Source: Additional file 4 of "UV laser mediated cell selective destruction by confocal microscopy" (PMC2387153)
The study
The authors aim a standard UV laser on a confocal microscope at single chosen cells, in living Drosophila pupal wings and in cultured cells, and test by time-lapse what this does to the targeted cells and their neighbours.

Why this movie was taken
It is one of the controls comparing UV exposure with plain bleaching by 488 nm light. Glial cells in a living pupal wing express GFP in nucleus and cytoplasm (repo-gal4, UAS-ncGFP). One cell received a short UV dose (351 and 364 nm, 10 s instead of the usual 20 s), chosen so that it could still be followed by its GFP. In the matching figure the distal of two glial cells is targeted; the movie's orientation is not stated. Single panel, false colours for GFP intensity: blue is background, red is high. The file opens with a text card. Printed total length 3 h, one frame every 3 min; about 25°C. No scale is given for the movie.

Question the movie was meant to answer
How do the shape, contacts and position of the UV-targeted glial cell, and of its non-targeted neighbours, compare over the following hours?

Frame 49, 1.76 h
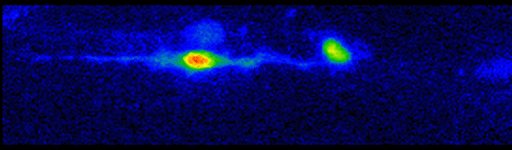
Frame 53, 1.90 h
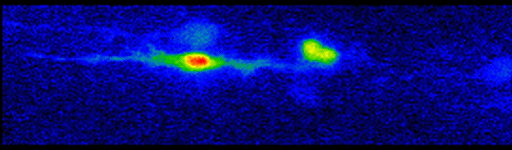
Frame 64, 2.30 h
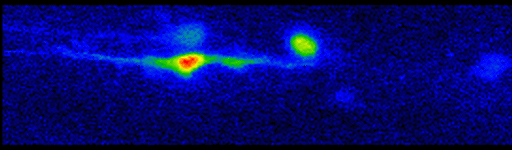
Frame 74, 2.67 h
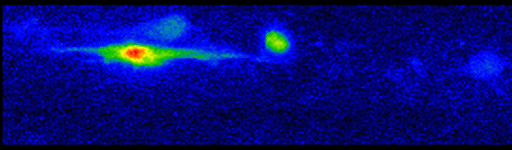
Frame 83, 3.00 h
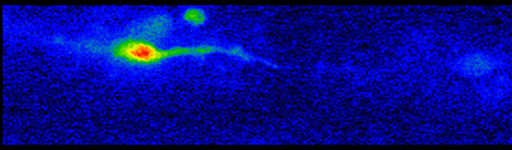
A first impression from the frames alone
The neighbour's process tip stays under or next to the remnant for over an hour after apparent loss of contact. Seen: from about 1.7 h the visible end of the neighbour's thin process lies within about one or two remnant diameters of the target's remnant along the chain. Both shift toward the neighbour together until 2.89 h. The remnant is lifted sideways at 2.3-2.6 h but is back near the chain line at the tip by 2.8 h. Separation is unmistakable only in the final jump, when the tip stays behind. Established: Drosophila glia can engulf dying cells and debris. Inference: the damaged cell may stay tethered to, or be held by, the neighbour long after the 'cell moves away' label, so loss of contact may come much later than loss of the GFP bridge.

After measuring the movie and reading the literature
Dying glial cell lingers beside its neighbour's process
In the one movie available, the rounded remains of a UV-damaged fly wing glial cell stay within a few micrometres of its neighbour's thin process for about an hour and a half before leaving, but whether the two are physically attached could not be tested.

When one of two joined wing glia is given a mild UV dose, it shrinks to a ball that lingers beside its neighbour's process. That much is real, in one pair of cells in one movie. Whether they are attached was not established: the decisive tests (membrane marker, two colours, z-sections, Draper loss) cannot be run here, and my substitute failed its positive control.

Held and title frames stretch the first reader's clock. Counting distinct images at 3 min, the interval runs from about +95 to +188 min after UV, and the 'cell moves away' label falls at about +137 min. The remnant lies within one diameter of the traced process in 29 of 32 images, and in 14 of 17 after the label. The median edge gap is 13 px, roughly 3 um. The relation is not fixed: the visible tip stops short, later lies under or past the ball, then stops short again.

The claim that separation is clear only in the last jump is wrong. At frame 77 the ball sits about 5 um off the process across a dim gap, then is back beside the tip 3 min later.

Shared movement is weak evidence for a link. Everything shifts the same way at different speeds, so rigid drift is excluded but differential tissue or glial movement is not. Some tip-remnant correlations were positive, up to 0.57, but a pasted synthetic remnant dragged the detected tip with it. The raw step correlation, 0.32, falls to 0.17 without one step.

By eye, frames 65 and 67 show faint strands from process to ball, and signal is often higher on the process side. Measured against a sum of halo and process tail, 7 of 33 images were positive, 1 of 33 exceeded an untethered control, and frames 65 and 67 were negative. The movie's residuals were nevertheless slightly above the control's. Artificial strands were also missed, in at least 11 of 12 frames, so this result neither supports nor excludes a tether.

My best reading, by inference, is loose confinement along the nerve track followed by escape (about 60%); a residual tether is the main rival (about 25%). No engulfing cup is seen.

The paper already states contact loss between 2.25 and 3 h, and its +2h15 panel shows the process beneath the remnant. What remains is a measured apposition and one brief separation in a single pair. The other glial movie, S3, has no damaged cell, so repetition is untestable.

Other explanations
1) Residual tether or adhesion, about 25%. For: faint strands appear by eye in 2 frames, 65 and 67; signal beside the remnant is often higher on the process side in frames 60-71, though the process and halo lie there. Residuals were less negative than in an untethered synthetic control (median -0.031 against -0.075, p = 0.019, images not independent). Against: only 7 of 33 images have a positive residual and only 1 of 33 (frame 71) exceeds the control maximum; frames 65 and 67 are negative (-0.071, -0.109). However, adding an artificial strand to 12 real frames was detected in at most 1 of 12, so this negative has little weight. Raw step correlation with the tip is 0.32 (p = 0.08), 0.17 (p = 0.36) without one step. Frame 77 shows no visible strand.
2) Carrier or holding cell without label, such as a hemocyte, about 7%. For: abrupt hops and exit. No marker, no direct evidence.
3) Neighbour actively holding or engulfing it, about 5%. For: glia engulf axon debris. Against: no cup is seen and the remnant leaves.
4) Projection overlap only, about 3% as the whole story; the movie is a z projection, so contact is unproven in any case.

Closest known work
Nearest: PMC2387153 (opened), the same movie, with contact loss stated at 2.25-3 h. Left as new: only the measured apposition (29 of 32 images) and the brief frame 77 separation, in one pair.
PMC10820749 (passages opened): zebrafish Mueller glia extend processes to and around dying cells and hand them to microglia. Same: glial process at a dying cell. Differs: organism, clear phagocytic cup.
PMC10227080 (passages opened): adult Drosophila wing nerve glia engulf axon debris through Draper. Differs: axon debris, not a glial corpse.
PMC5114015 (passages opened): glial chain migration on pupal wing L1; cites Aigouy 2004 and 2008 on cell ablation, which I did not open. No dying-cell tether in the passages read.
PMC6122984 (passages opened): hemocytes and flow in pupal wing veins at later stages; bears on rival 2.

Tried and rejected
Two tip trackers followed the halo or stopped early.
Tip-remnant correlation: strong after subtracting the companion (0.57) and over 9 min (0.47, p = 0.01), but the first shares the companion's noise, and pasting a synthetic remnant on frame 83 moved the detected tip (r = 0.82-0.90). Without early frames the 9-min value is 0.22, p = 0.35. The circular-shift null in a check does not remove this bias.
Bridge residual test: failed its positive control, so not used as evidence for absence.
Intensities come from a compressed false-colour movie and are only relative.

